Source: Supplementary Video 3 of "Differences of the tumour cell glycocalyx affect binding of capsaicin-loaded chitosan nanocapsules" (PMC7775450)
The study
The authors compare the layer of surface sugars (the glycocalyx) on human bladder cancer, benign urothelial and melanoma cell lines, and test how the cells interact with positively charged chitosan nanocapsules (Chi-NCs), which have an oily core and a chitosan shell and can carry the drug capsaicin.

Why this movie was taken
It is a short live recording of adherent T24 human bladder cancer cells after Chi-NCs are added at 5.6 × 10^12 particles per mL. The label reads "500µM Chi-NC_T24"; 500 µM is the capsaicin dose equivalent to this particle number, and it is unclear whether these capsules contain capsaicin. Green is DiO, a lipophilic fluorescent dye loaded in the capsule core; no separate cell marker is mentioned. Single panel, fluorescence microscopy at 37 °C. The methods give one image every 10 s for 10 min; the printed clock (mm:ss) runs from 00:18 to 09:44. Scale bar 50 µm.

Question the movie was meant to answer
Where is the nanocapsule fluorescence over the first ten minutes after addition, and does anything about the cells change during that time?

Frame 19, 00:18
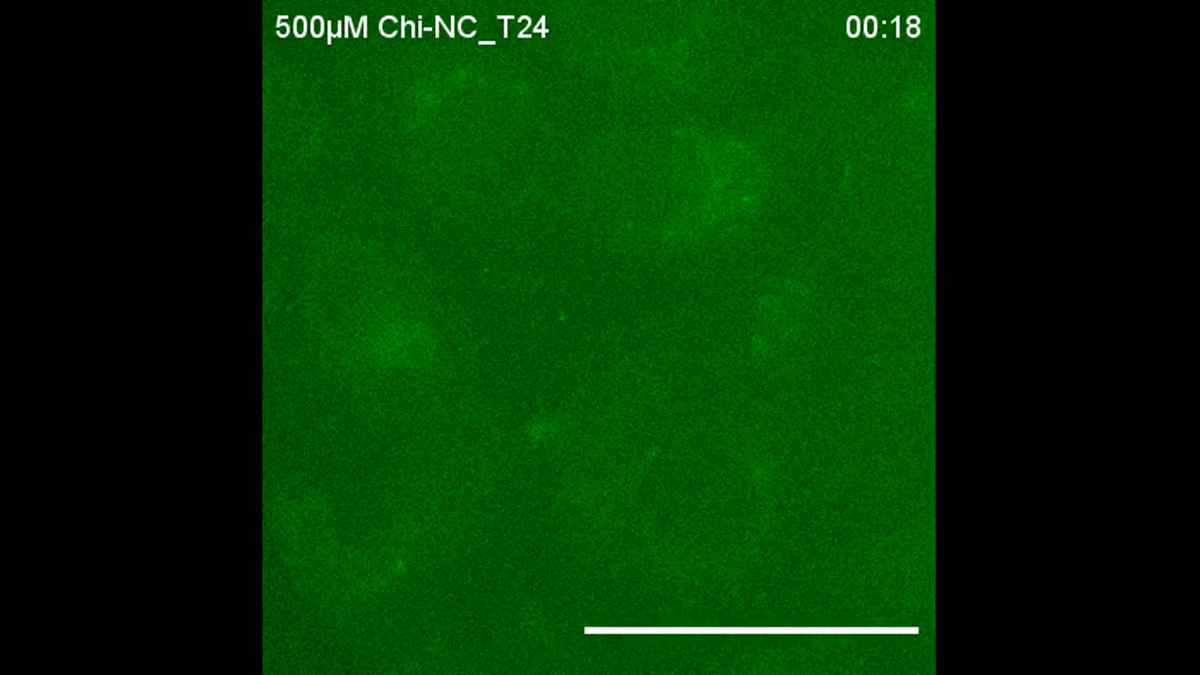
T24 cells, a line from human bladder carcinoma, are attached to the dish and coated with a glycocalyx, a layer of membrane-anchored glycoproteins and proteoglycans. Sialic acids and sulphated sugars typically make this layer negatively charged, so it is the first thing a particle meets. The capsules' chitosan shell carries amines, some still protonated near neutral pH, so electrostatic attraction should hold capsules at the cell surface. Endocytosis could then internalise them, usually over minutes to hours. DiO sits in the oily core and reports the capsule cargo, but being lipophilic it could also pass into cell membranes, so signal on a cell does not by itself prove that an intact capsule is there. The experiment asks how quickly this contact develops and whether the cells respond.

At 00:18 DiO has barely concentrated on the cells. The record is dark to 00:16, opens at 00:17 under a bright haze, and loses more than half of it by 00:18, while the brightest cell patch keeps about the same excess over its surroundings. Suspended capsules could not clear that fast, so much of this haze is probably stray light or camera offset, with capsules in the medium contributing an unknown share. The faint patches likely mark cell bodies through autofluorescence or early binding. No continuous cell outline is visible, so cell shape and health cannot yet be judged, nor can surface be told from interior.

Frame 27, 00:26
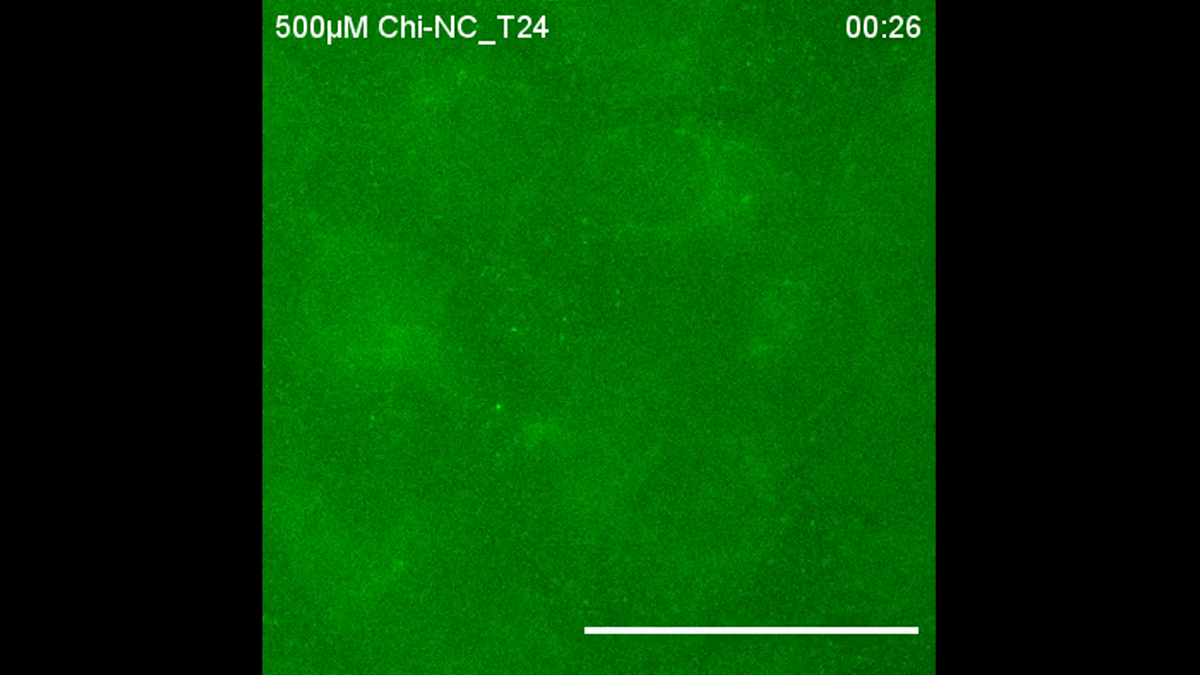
The first DiO-loaded capsules are now reaching the T24 layer and some are sticking. From about 00:21, sharp puncta appear one after another, and the brightest, seen by 00:22, holds its place through 00:26. A free particle of roughly 100-200 nm would diffuse several micrometres in that time, so these are probably tethered capsules or small clusters, consistent with chitosan amines binding anionic surface sugars. Several lie between the diffuse patches, where they could sit on thin cell margins or on the dish; without a membrane marker the two cannot be separated.

The haze also rises by about a quarter from 00:23 to 00:26, by nearly the same amount in every part of the field. That evenness fits a broad out-of-focus layer, either capsules in the overlying medium or stray light, better than a local plume. The cell patches gain much less than the haze, so they were probably mostly autofluorescence and not capsules. Seconds are very short for endocytosis, and no cell change is visible.

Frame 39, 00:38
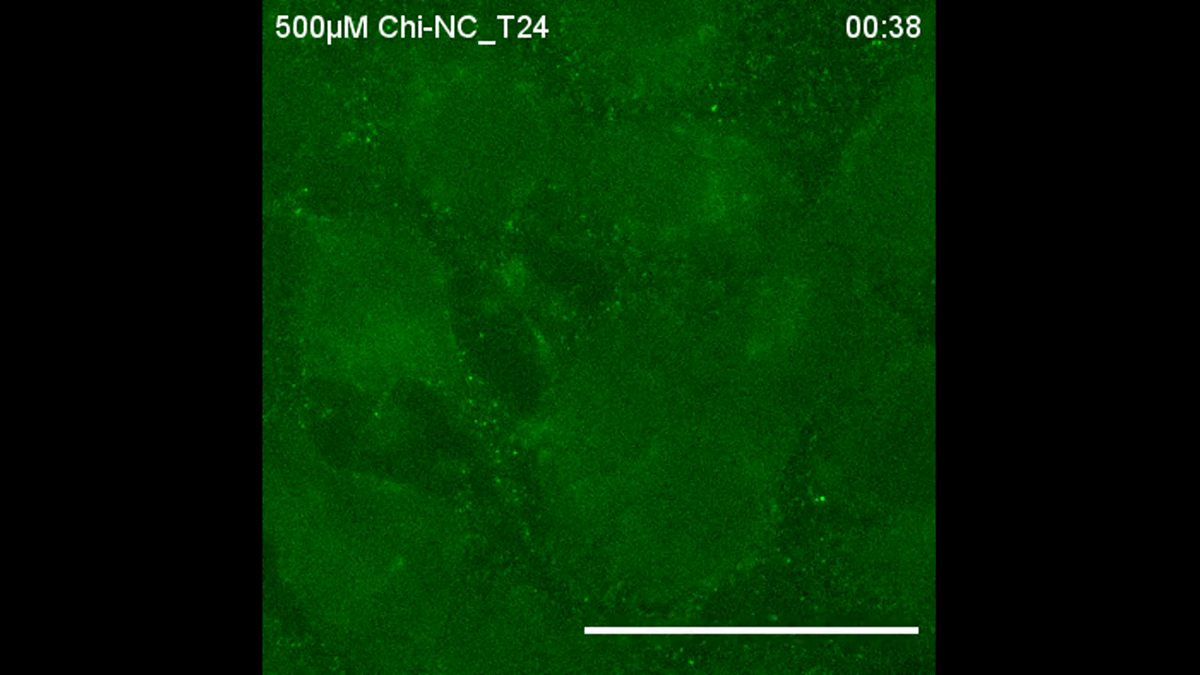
DiO-loaded capsules are now accumulating as fixed puncta, mostly along T24 cell margins and in the spaces between cell bodies. About half of the brighter spots present by 00:28 are still in place at 00:38, far more than chance would give, while neighbours are added, so attachment outlasts the diffuse signal. The haze stays high to about 00:34, then nearly halves by 00:38. Bound puncta keep their brightness and cell bodies keep their excess over the darker areas through this fall, so a layer of light is being removed without loss of anything held by the cells. A dispersing capsule plume above the focal plane or a drop in stray light would do this; depletion by binding is unlikely to be so fast and even.

Cell borders now emerge, some edged with puncta, probably because there is less haze over them rather than because the cells changed shape. If focus lies near the dish, spread cells would shield their undersides and leave capsules to land at edges and on exposed substrate, with those on upper membranes out of focus. The smooth dark areas with few puncta could be gaps or dye-poor cells or nuclei. Nothing yet shows internalisation or cell damage.

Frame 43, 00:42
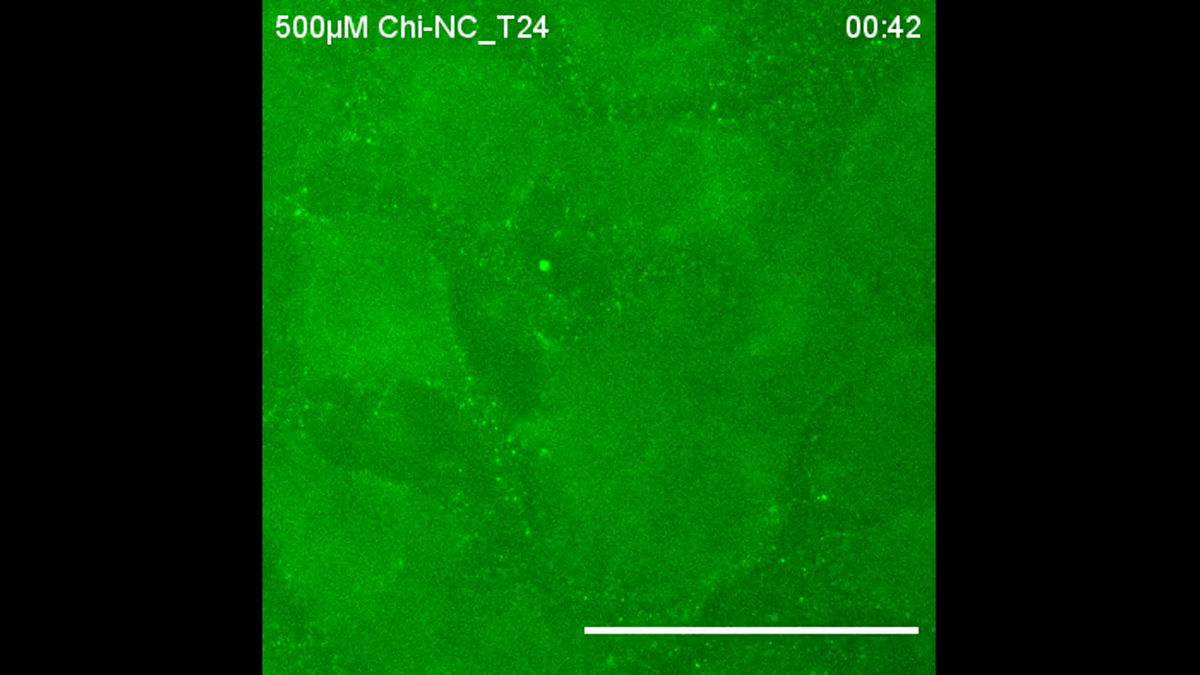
A larger DiO-rich particle is settling onto the T24 layer while diffuse light returns over it. The small blurred patch near its position at 00:38 was probably this particle out of focus, since it gives way to a sharp body at 00:39. The particle then moves roughly 2, 1 and under 0.5 µm in successive seconds. That slowing suggests contact with a sticky surface, although diffusion could look similar over so few steps. At about 1.5 µm it is probably a clump of capsules or a merged oil droplet, and whether it rests on a cell or in a gap is unclear.

The haze rises steadily from 00:40, most strongly by 00:42, over cells and gaps alike. This reversal weakens the idea that binding had depleted the fluid. The puncta stay sharp and gain little brightness, and cell bodies gain little over gaps, whereas a longer exposure or higher gain would have amplified both with the haze. The added light is therefore probably a layer on top, from dye-laden fluid above or stray light. Fixed puncta and cell borders stay in place, so it is not evidence of uptake, and the cells show no shape change.

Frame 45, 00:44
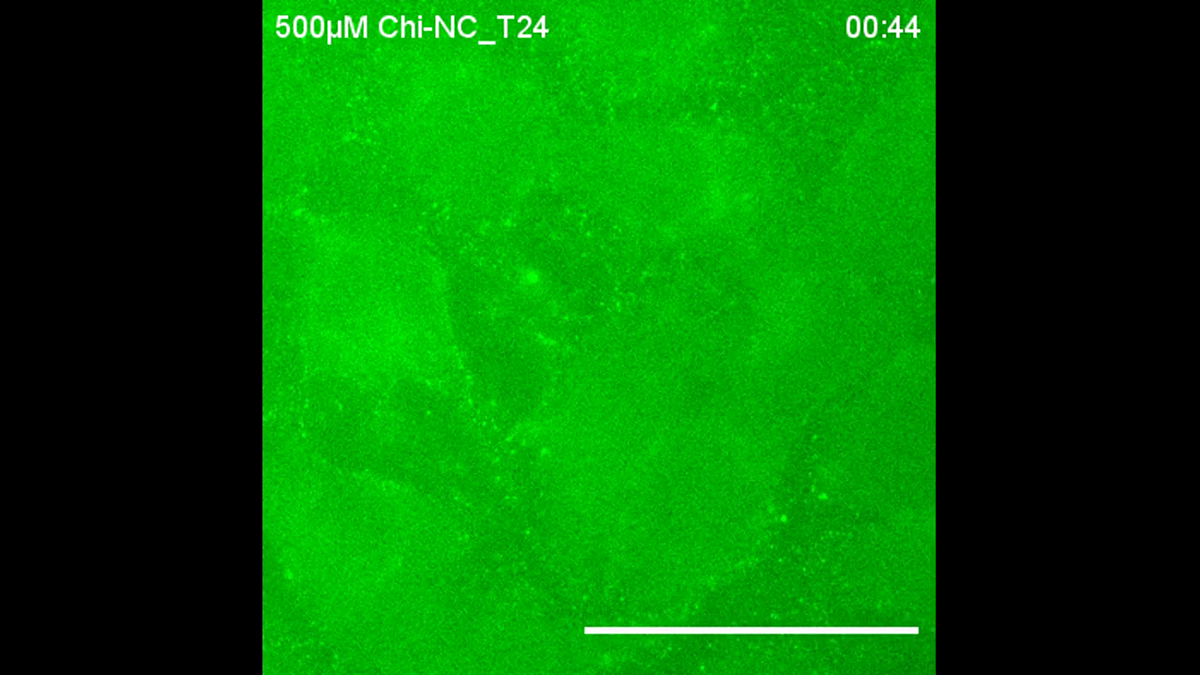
The large DiO-rich particle is still moving over the T24 surface and is not yet held. It moves about 1.3 µm by 00:43 and as much again by 00:44, where it blurs, probably as it shifts out of the focal plane. These steps match free Brownian motion for a body of its size in warm medium (roughly 1.3 µm per second), so the contact inferred at 00:42 was at most brief or loose. Much smaller puncta around it hold their places, which makes them the better evidence for attachment. One appears at a cell margin at 00:43 and is still there at 00:44, probably a newly bound capsule cluster, although two frames are few.

The haze keeps rising over cells and gaps together, while the difference between a bright cell body and a gap stays the same. The extra light therefore lies over the cells rather than in them: more capsules in the overlying fluid, or stray light. Cell borders stay put, with no sign of rounding or blebbing.

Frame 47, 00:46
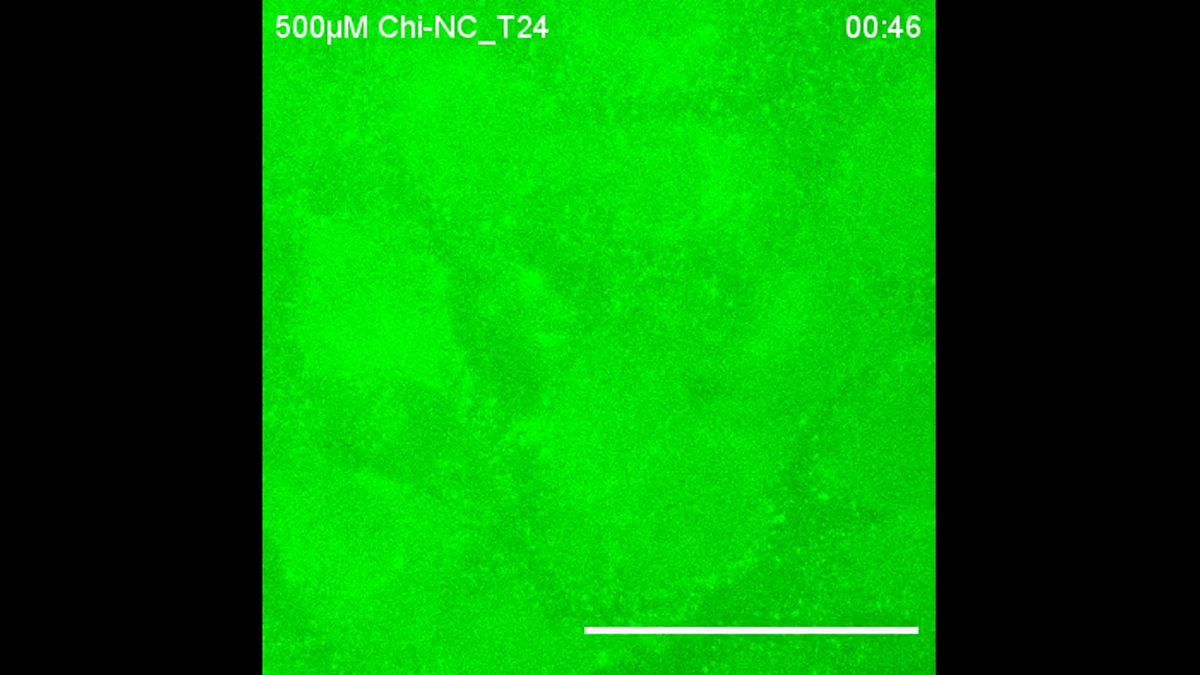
The large DiO-rich particle comes to rest over the T24 layer: it shifts less than about 0.6 µm in each of these two seconds, after steps of about 1.3 µm before. It is probably becoming tethered, although it is also blurring, which makes small steps harder to see.

The diffuse signal keeps climbing by about a tenth per second, over cell bodies and gaps together and without widening the difference between them. Two seconds is far too short for cells to internalise that much cargo, so the gain probably lies in overlying fluid or stray light. Most bound puncta along cell margins are still recognisable at 00:45, and about half at 00:46, but they fade progressively even over the darker areas that are not yet saturated. This fits a gradual focus shift plus lost display range, rather than capsules detaching or releasing dye into membranes, since simultaneous release everywhere is unlikely. Cell borders grow faint but keep their positions, with no visible rounding or blebbing.

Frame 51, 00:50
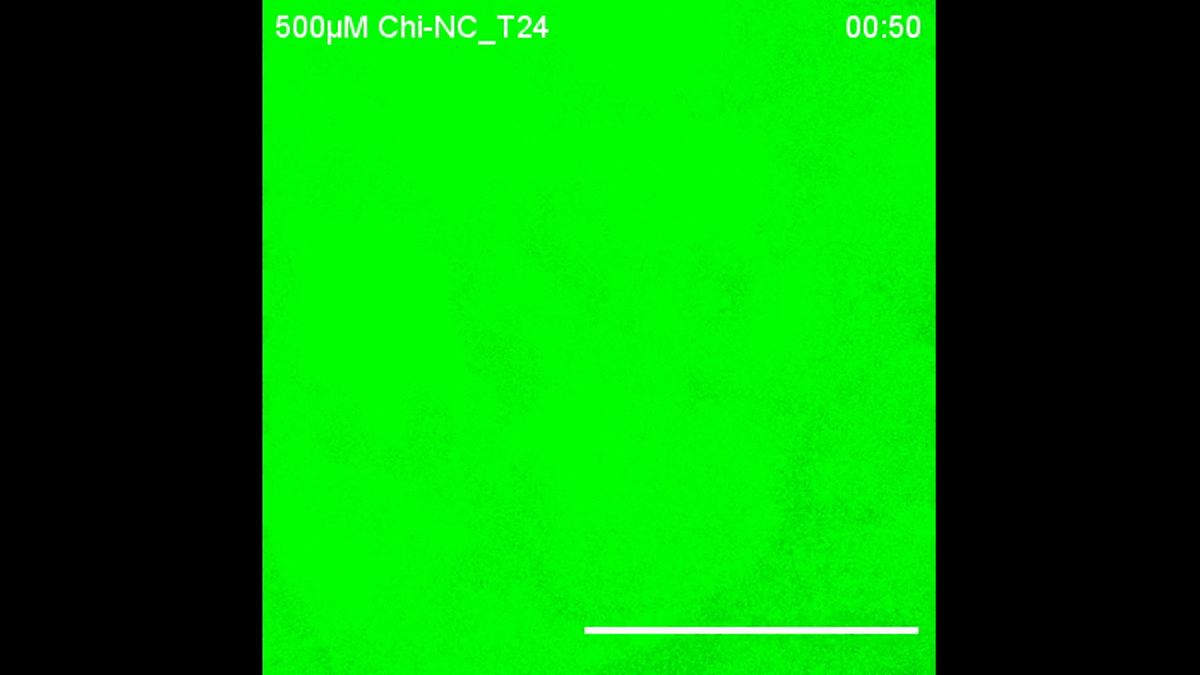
A diffuse layer of light, from capsules in the medium, stray light or both, dominates the signal over the T24 layer. It climbs every second over cells and gaps alike until, by 00:50, most of the field is saturated and no longer reports how much dye is present. Bodies clip first, from about 00:48, and the gaps last, because bodies started brighter. Their lead over the gaps stayed nearly constant until clipping set in, so the rise itself adds nothing measurable to the cells. The constant lead probably belongs to the cells as autofluorescence, capsules on the upper surface or DiO in membranes. A rise in exposure or gain would have widened it, which argues against that explanation.

Bound puncta along a cell margin remain in place at 00:47 and fade into the background over the next two seconds; gradual masking with defocus fits better than detachment. The large particle, now a faint blur, also keeps its position to 00:48 before it is hidden. The cell margin is still traceable at 00:50 in the same position, so this cell shows no obvious retraction, but finer changes such as blebbing would now be hidden.

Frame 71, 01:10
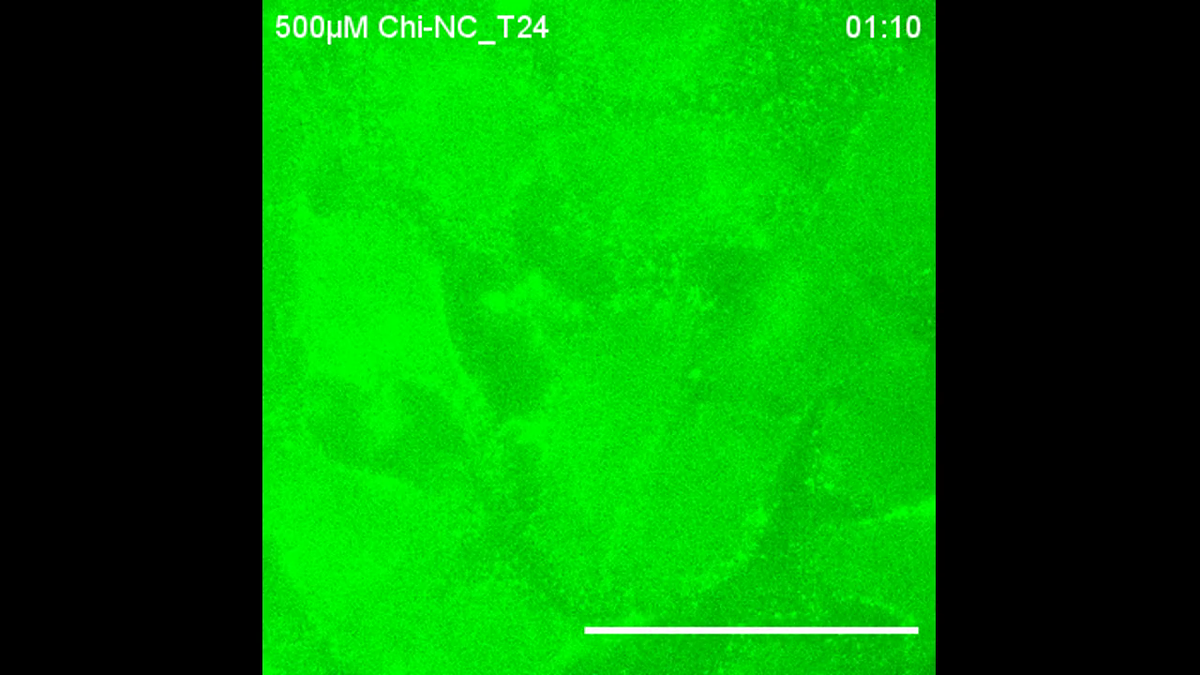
The T24 layer emerges again from a large, transient surge of diffuse light, with capsules at its margins. The signal saturates the whole field by about 00:57, then recedes first slowly, to 01:03, and quickly by 01:10, over cells and gaps alike. Cells could neither export nor degrade cargo that fast and that uniformly, so an overlying layer is fading: capsule-rich medium mixing away, or stray light falling. It is the second such rise and fall, so neither peak measures uptake.

As the signal unclips, puncta are seen again along the same large cell's rounded border and beside its neighbour, so the margin still carries capsules, although individual puncta can hardly be matched through the haze. One body is recognisable: a DiO-rich particle reappears where the large particle stopped at 00:46, within about half a micrometre. That clump was probably captured after all and held through the surge. Several cell bodies are clearly brighter than the darker areas between them, so some DiO is probably associated with the cells, although autofluorescence contributes and surface cannot be told from interior. One thin cell edge is outlined as a continuous line, perhaps closely packed capsules or dye in the membrane. Borders match their earlier positions, without visible retraction or blebbing.

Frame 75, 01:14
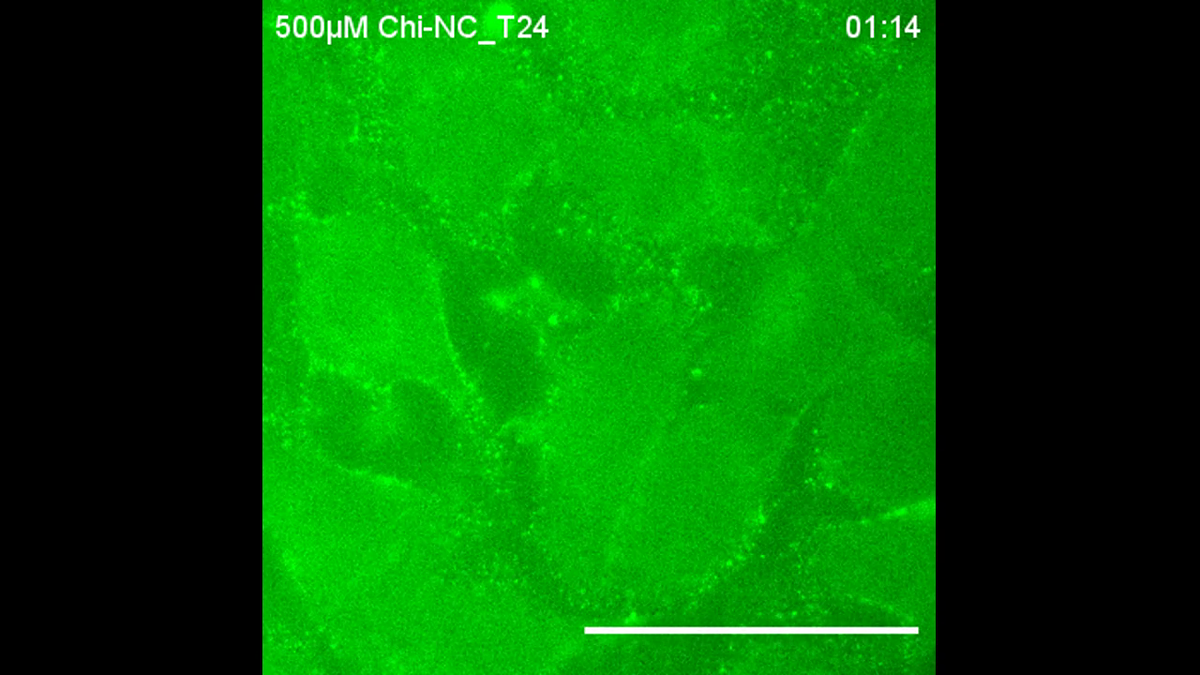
Capsules held at T24 margins now stand out clearly because the diffuse signal above them keeps falling. The decline is steady from 01:10 to 01:14, and puncta sharpen together across the field from about 01:12, which suggests unmasking plus a return to focus. They bead the curved edge of one cell and crowd into narrow junctions between neighbours, and most hold their places over these seconds, so these capsules or clusters are probably anchored, plausibly to surface sugars. Only about a quarter of the puncta seen before the surge have a counterpart at the same spot now, still several times more than chance. The rest have been joined or replaced by others, through a somewhat different focal plane, new binding during the surge, or both.

The smooth dark areas between cells are rimmed by puncta but hold few inside. If they are bare dish, capsules prefer cell membrane to substrate, which would weaken my 00:38 idea that many land on exposed dish; if they are thin cells or nuclear regions, shielding could explain it.

Cell bodies dim along with their surroundings but keep their full lead over the gaps, so a cell-associated signal persists under the fading layer. It may be autofluorescence, membrane dye or surface capsules. No perinuclear vesicle cluster, retraction or blebbing is visible.

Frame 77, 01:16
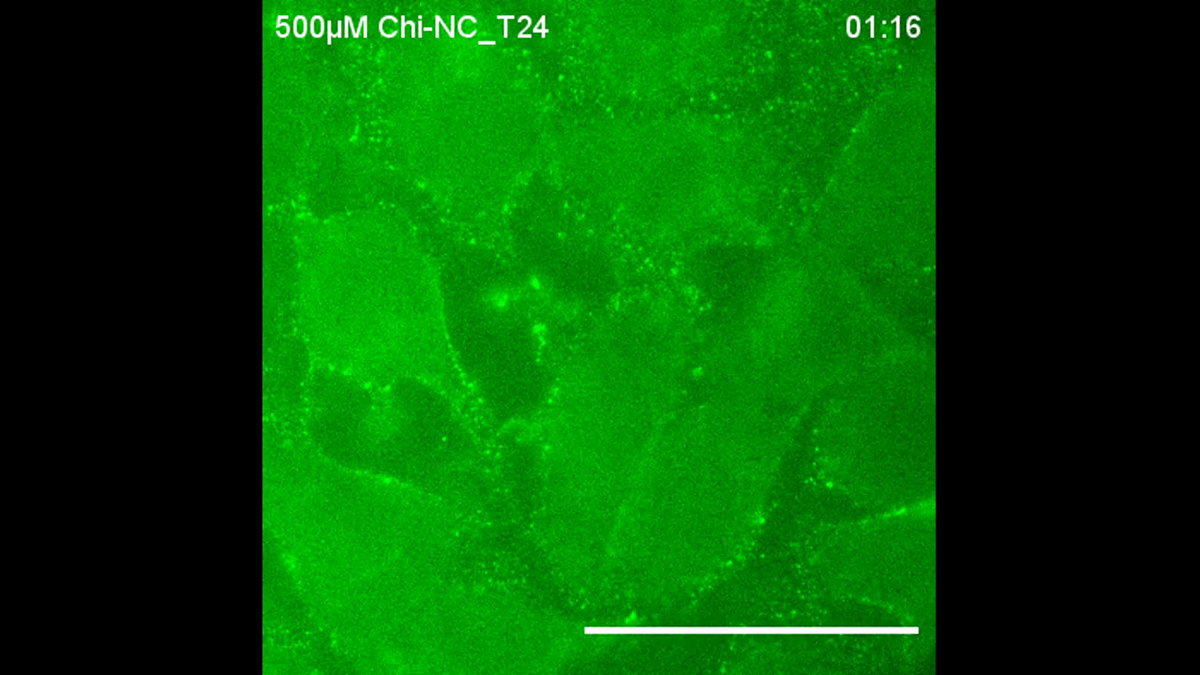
Capsules remain anchored to the T24 margins while at least one larger DiO-rich particle still moves freely among them. This particle, probably a capsule clump, travels about 2 µm in each of two successive seconds and changes direction, reaching a beaded cell edge beside a dark area by 01:16. Such steps fit Brownian motion, perhaps with some flow, and one frame at the edge cannot show capture. Another large blurred particle, visible at 01:14, is gone by 01:15, probably carried out of focus. The smaller puncta around the cells keep their places over the same seconds, so the contrast in mobility supports true attachment, plausibly to surface sugars.

DiO haze keeps falling over cells and dark areas alike, continuing the clearing and sharpening the puncta. The brightest cell body dims too but stays above its surroundings, which could be autofluorescence, DiO in membrane or unresolved surface capsules. Cell outlines are unchanged, and nothing yet distinguishes internalised capsules from surface-bound ones.

